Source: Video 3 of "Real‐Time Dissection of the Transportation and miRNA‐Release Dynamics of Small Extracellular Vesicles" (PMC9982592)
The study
The authors label small extracellular vesicles (under 200 nm) from human oral cancer cells (CAL27) with quantum dots, add them to cultured human umbilical vein endothelial cells (HUVECs), and track single vesicles in the living cells.

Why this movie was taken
It is an example recording for the analysis of how individual vesicles move in an endothelial cell; no inhibitor is mentioned for it. Red is QD 705 bound to the biotinylated vesicle membrane, so red spots report vesicles. Live spinning-disk confocal imaging at 37 °C, single panel, one colour. A thin yellow circle marks one spot, apparently the vesicle being followed. White lines are drawn on; they are not explained in the caption, but probably mark the cell edge (outer) and the nucleus (inner), as an ellipse does in another figure. The paper gives 200 ms between frames for a similar recording, but not for this one. No clock or scale bar is visible in the frames seen. Video 4 has the same caption, so a mix-up between the two is possible.

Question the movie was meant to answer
How does a single vesicle move in an endothelial cell over time, in what direction, how fast, and where is it at the end?

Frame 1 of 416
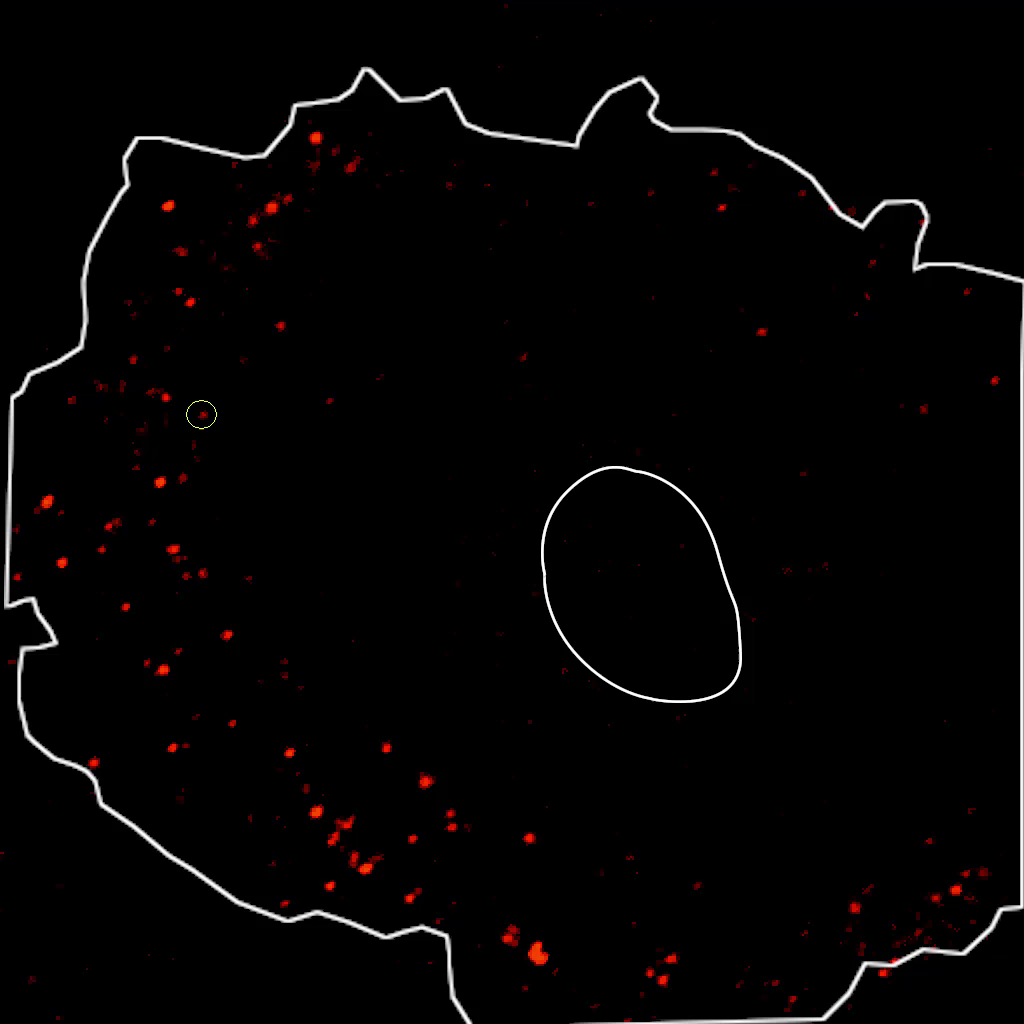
An endothelial cell (HUVEC) has taken up, or at least bound, small vesicles shed by oral cancer cells, and each QD 705 spot reports vesicle membrane. From other work, such vesicles usually enter by endocytosis and are then carried inside endosomes: slow, confined movement in the actin-rich periphery, then faster runs along microtubules, with dynein pulling toward the nucleus and kinesin pulling back outward. Late endosomes and lysosomes tend to gather near the nucleus. The label follows the vesicle's membrane, so it cannot show by itself whether the RNA cargo has been released.

At the start, the vesicles are mostly peripheral. Spots crowd a broad band inside the presumed cell edge, while the region around the presumed nucleus is nearly empty, so this cell is probably early in uptake, with little delivery inward yet; a single optical section could also miss vesicles at other heights. The brightest, largest spots probably hold several vesicles in one endosome or a surface cluster, whereas the dim ones may be single vesicles or out of focus. The circled vesicle is one of the dim ones, at the inner border of the peripheral band with mostly empty cytoplasm between it and the nucleus. One frame cannot say whether it is inside the cell or attached to a motor; its path will test that.

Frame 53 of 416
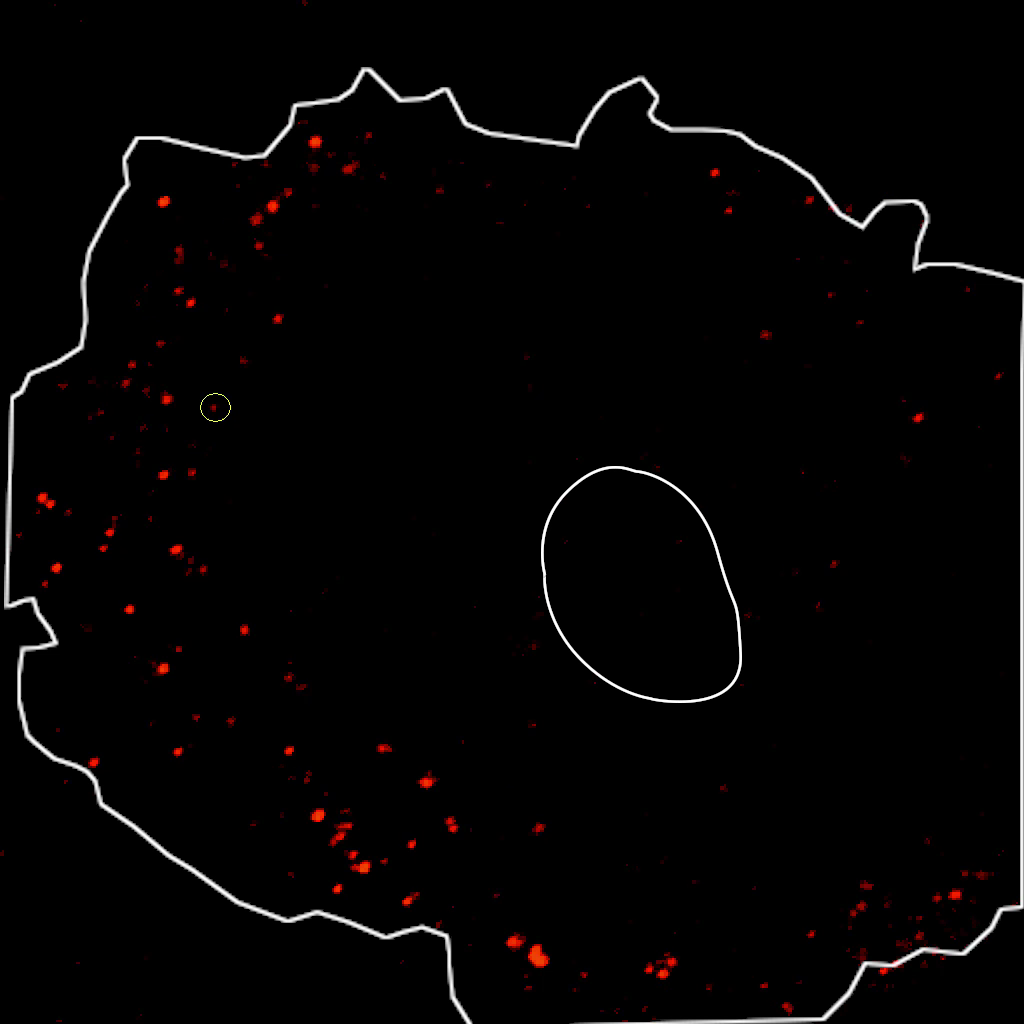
The vesicles are mostly held locally in the cell periphery, with little long-range transport yet. The circled vesicle wanders back and forth around its starting place, then ends about half a circle-width further in, toward the cell interior but not straight at the nucleus. Such reversals fit a carrier hindered by cortical actin or only briefly engaging motors; a vesicle still on the membrane could look similar.

One brighter neighbour nearer the lower-left edge behaves differently: it stays put for about half the interval, then shifts steadily inward by a few spot widths. That pause followed by directed movement probably reflects a motor catching on a track, though the short path does not identify dynein or microtubules. A bright spot at the left margin elongates and resolves into two, supporting the idea that some bright spots hold several vesicles; two close carriers separating is as likely as one splitting. The perinuclear region remains nearly empty, so there is no visible build-up there.

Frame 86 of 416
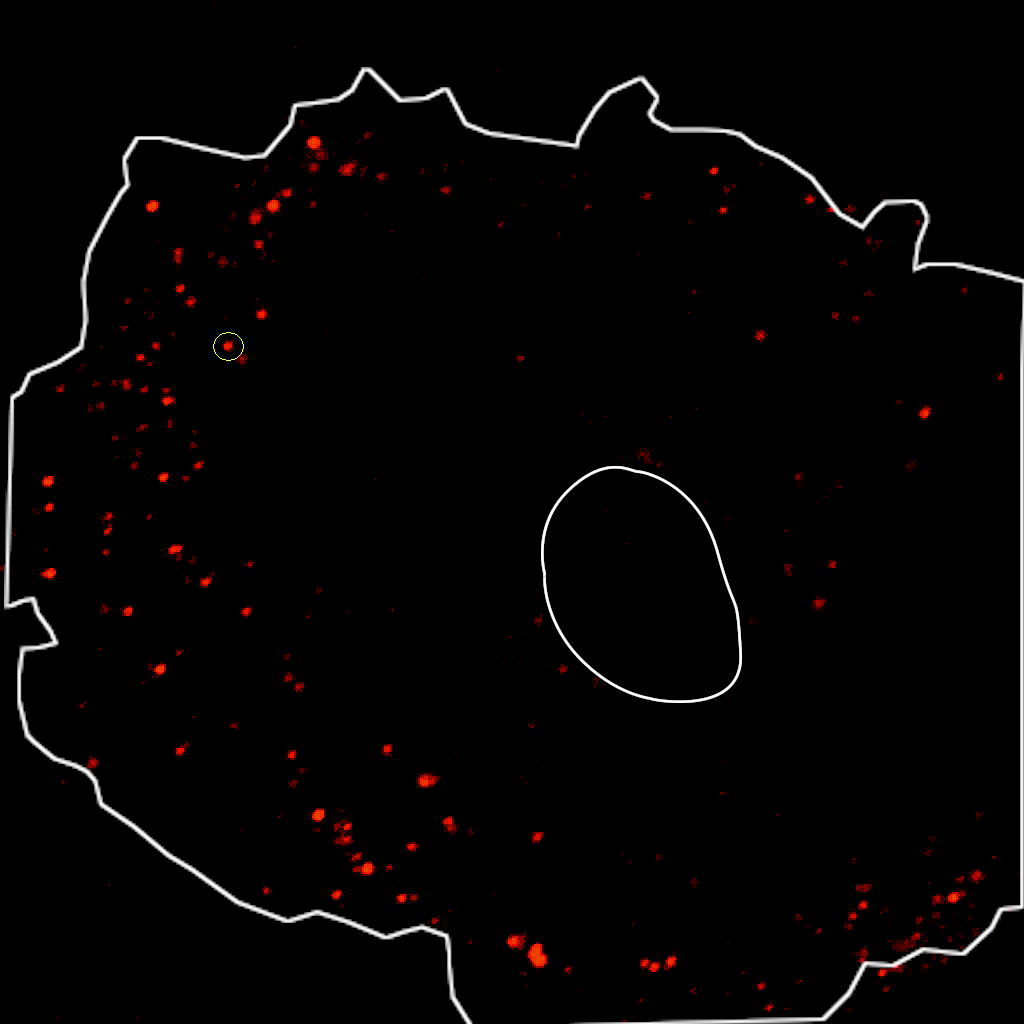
The circled vesicle has switched from local wandering to directed transport, but the run takes it along the cell periphery rather than inward. It travels about two circle-widths in one direction without visible reversal, roughly parallel to the nearby cell edge, and finishes slightly farther from the nucleus. More than half of that distance falls in the first third of the interval, after which it slows almost to a halt beside a dim, nearly stationary vesicle. Such persistence suggests a motor pulling it along a curved peripheral microtubule, with the slowing perhaps due to detachment, opposing motors or crowding. This makes a passively held surface vesicle less likely. The vesicle brightens late, probably by rising into focus or through quantum-dot blinking; it has not merged with the neighbour, which remains distinct.

Nearby, another bright vesicle creeps outward, and the separated pair at the left margin moves further apart. Traffic is therefore not uniformly inward, and the perinuclear region remains sparse.

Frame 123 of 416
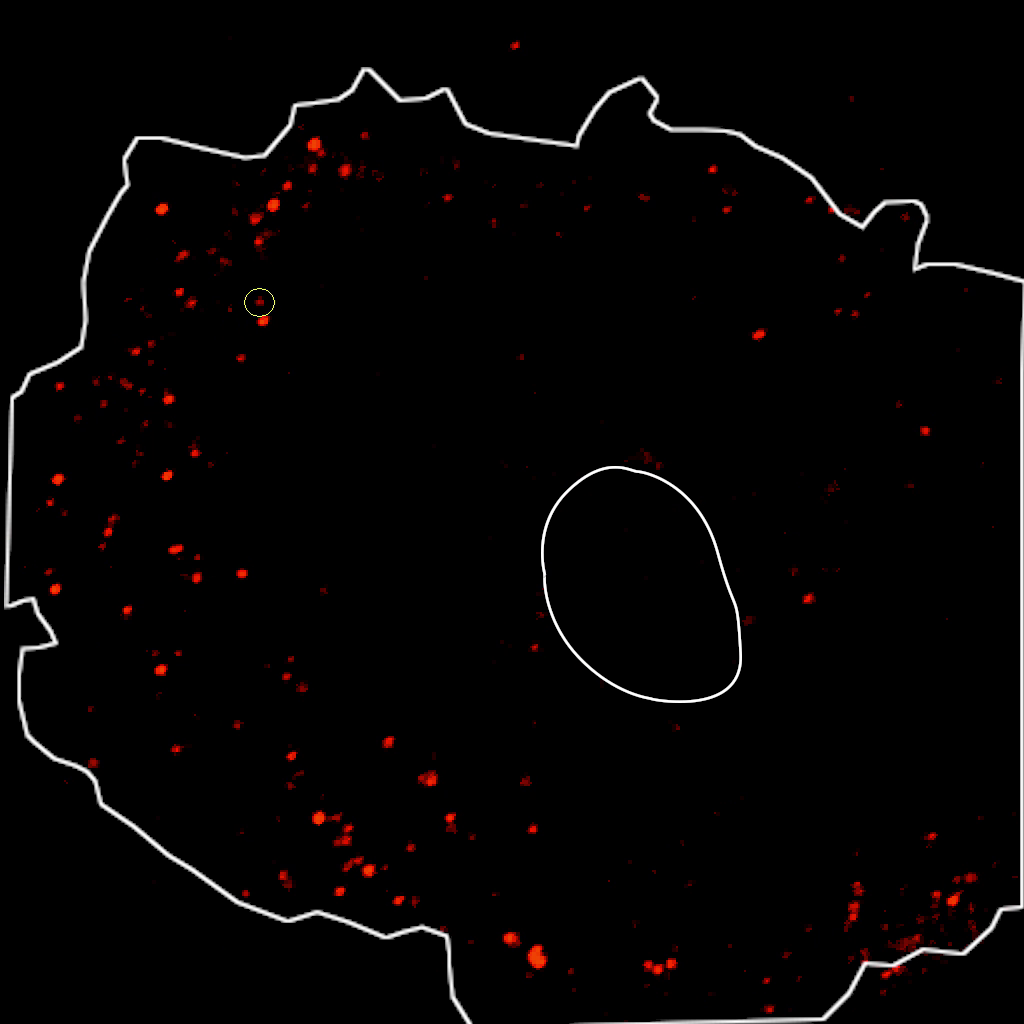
The circled vesicle pauses, then resumes transport along the cell periphery, so the earlier slowing was a temporary stall rather than lasting capture. It barely moves for the first third of the interval, then travels about one and a half circle-widths roughly parallel to the nearby edge, in uneven steps, ending about as far from the nucleus as it began. The dim neighbour beside it stays behind, so the two were not joined. The vesicle then passes a brighter, almost stationary one without merging. This stop-and-go pattern suggests motors re-engaging a peripheral microtubule after detachment or an obstruction, though neither motor nor track is labelled.

As it sets off, the vesicle dims to about a third of its earlier brightness but stays visible, which fits a rise or dip out of focus or quantum-dot blinking; it is not evidence of cargo release.

Another vesicle, deeper along the same side, moves over a circle-width in a similar direction, also with little net approach to the nucleus. Peripheral tracks may therefore be shared, while most vesicles stay local and the perinuclear region remains sparse.

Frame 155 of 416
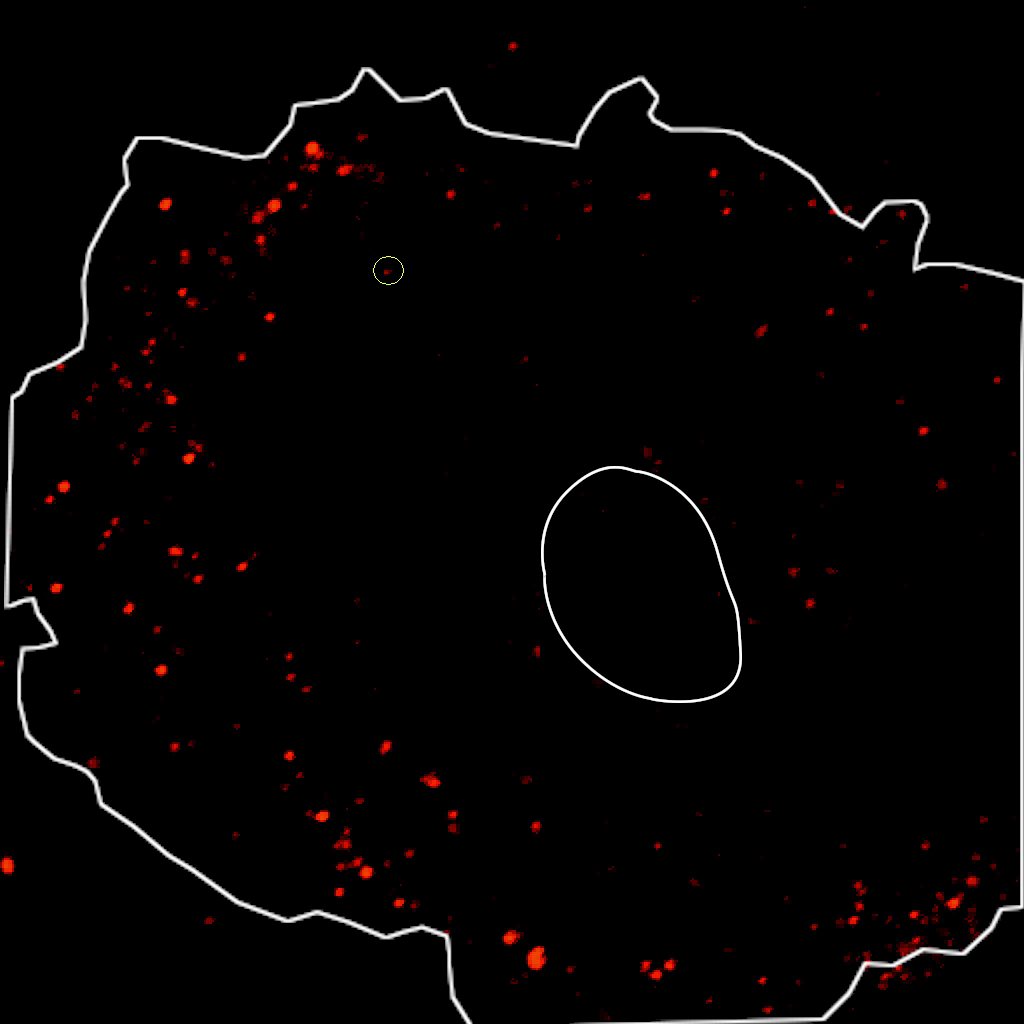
The circled vesicle makes its longest run yet, leaving the crowded band of peripheral vesicles for nearly empty cytoplasm. It covers a little over four circle-widths at a fairly steady pace with no reversal, and the brighter neighbour it had passed stays behind. Free diffusion would scarcely keep one direction this long, so a motor-bound carrier on a fairly straight, probably microtubule, track is the best reading.

The vesicle still runs roughly parallel to the nearby cell edge, but this stretch brings it more than two circle-widths closer to the nucleus. This is its first clear net approach, though it is aimed past the nucleus rather than at it, so delivery by dynein remains only a possibility. Its brightness flickers throughout, consistent with blinking or changing depth.

Most other vesicles stay confined. One in the left periphery waits, hops inward abruptly, then creeps on, suggesting brief motor engagement. A spot at the nuclear border, on the side facing the upper cell edge, is brightening in place. Vesicle signal beside the nucleus is thus rising slightly, but a focus shift would look the same as delivery.

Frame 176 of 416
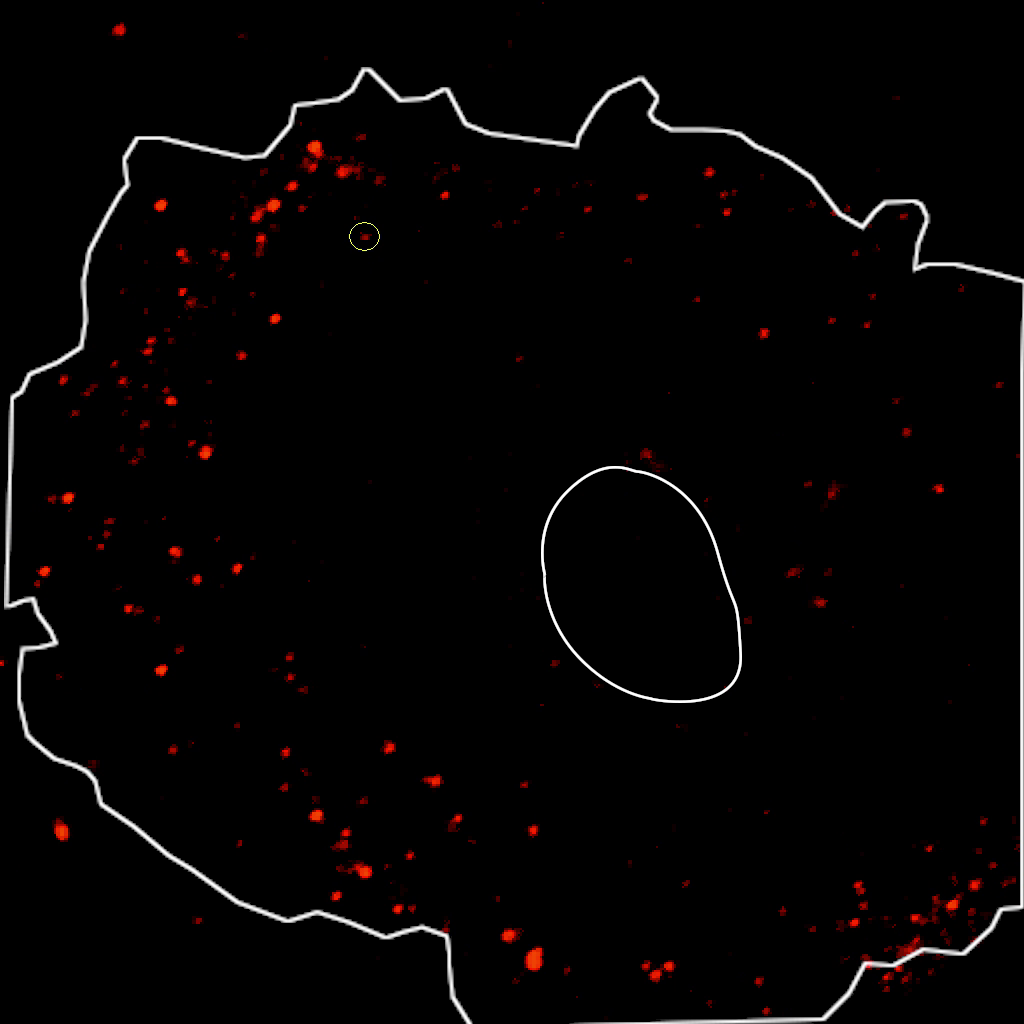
The circled vesicle's carrier turns outward, giving back part of the approach to the nucleus made in its long run. It first backs off and hesitates with a small jitter, then bends toward the upper cell edge and moves steadily, ending a little over one circle-width farther from the nucleus. The outward leg runs at about half its earlier pace. Motors of opposite polarity taking turns, or a switch at a microtubule crossing, would explain such a turn. Kinesin is a fair guess for the outward pull, but in a peripheral array of unknown polarity, direction alone cannot name the motor. The last run was therefore not committed delivery to the nucleus.

Other carriers also diverge: a bright vesicle in the left periphery shifts inward by about half a circle-width, mostly late, while another near the left edge creeps outward. A large spot outside the outline vanishes and a similar one appears nearby, probably material loose in the medium, unlike the persistent, confined vesicles inside. The perinuclear region stays sparse.

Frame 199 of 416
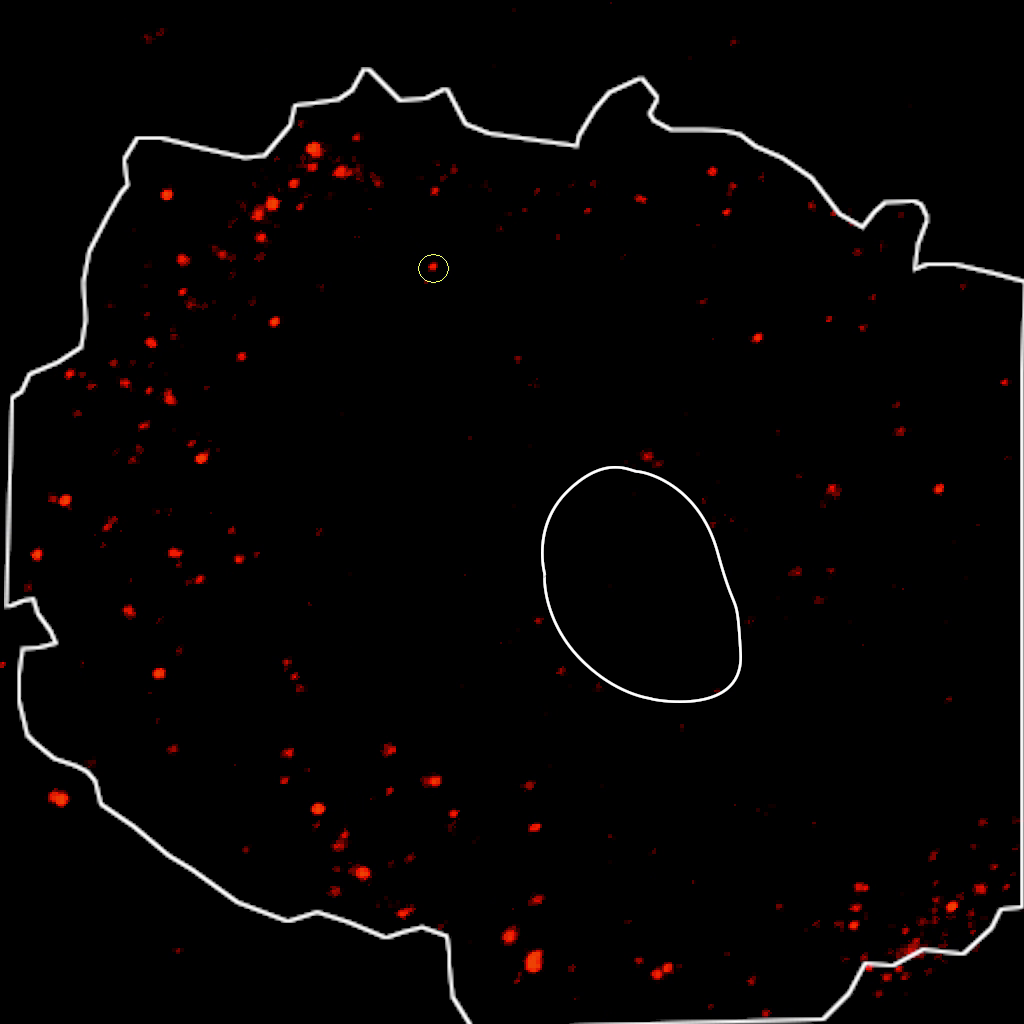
The circled vesicle's carrier reverses again, turning from its outward excursion to the most nucleus-directed run so far. For about half its path it runs roughly parallel to the upper edge with a slight outward drift. Then it bends inward, covers over a circle-width in about eight frames, and slows to a crawl. It ends about two circle-widths closer to the nucleus, heading within perhaps 15 to 20 degrees of it on this last leg.

This supports the earlier view that the outward leg was a temporary switch. A rotation from kinesin back to dynein, or a change of microtubule, would produce the turn. The later slowing could reflect opposing motors or partial detachment. The vesicle also brightens at the end, so it is probably better in focus or blinking less.

Most other carriers stay confined. One beside the left margin waits, then late moves about half a circle-width outward along the edge, so transport remains individual to each carrier. A few small spots now sit at the nuclear border and the brightest is still gaining in place, without a carrier seen arriving, so this is either slow accumulation or better focus.

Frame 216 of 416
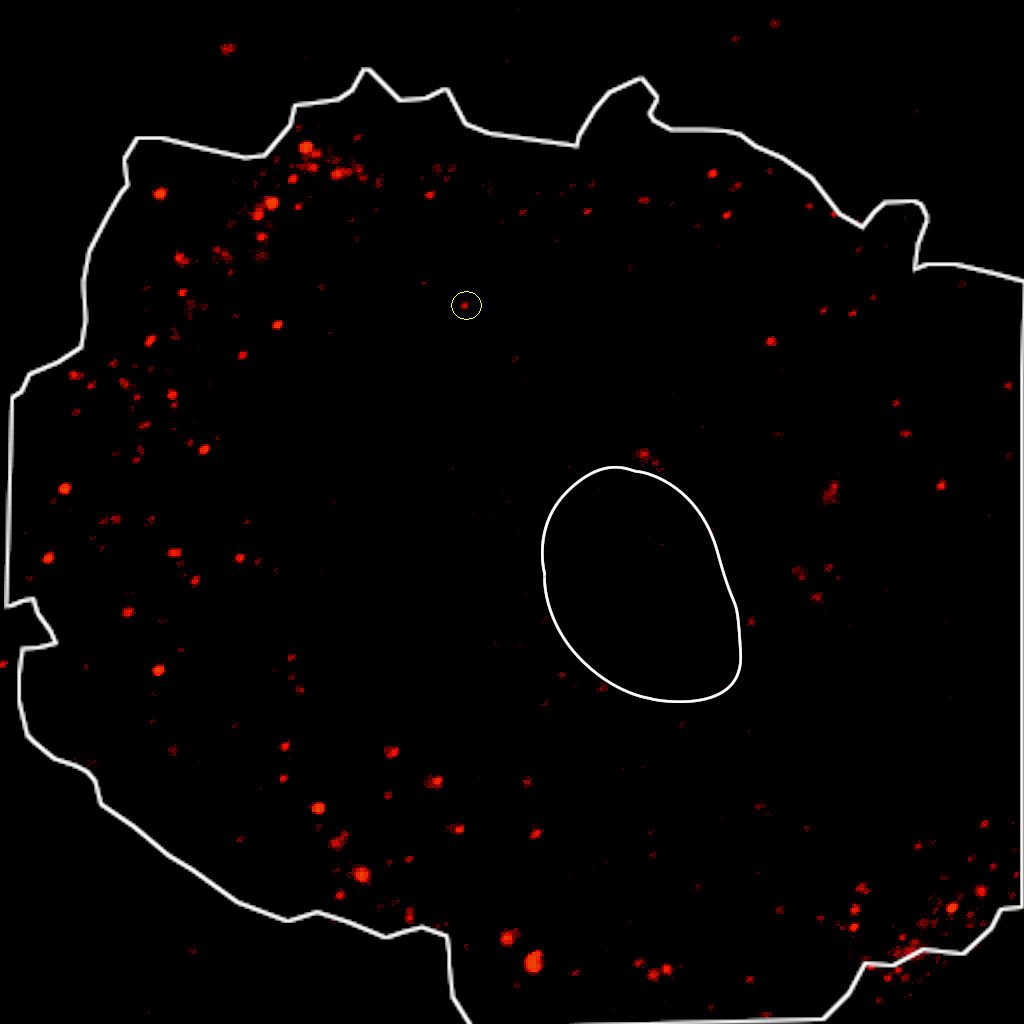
The circled vesicle's carrier continues toward the nucleus instead of reversing again. It covers a little over one and a half circle-widths, with no visible backward step and a heading within about 10 degrees of the nucleus, so nearly all its movement is net approach. It creeps at first and gains pace in the second half, so the slowing seen before was a partial hold rather than a detachment that ended the run. Sustained inward movement makes a dynein-driven carrier on a roughly radial microtubule more plausible than before, though neither is labelled. The uneven pace could reflect changing numbers of engaged motors or drag from cytoplasmic structures. The vesicle dims midway and partly recovers, again fitting blinking or a change in depth.

It is still several circle-widths from the nucleus, in nearly empty cytoplasm. One vesicle at the left margin hops inward by about a third of a circle-width early, then holds. Most others remain confined, and the few spots at the nuclear border stay in place, with no new carrier seen joining them.

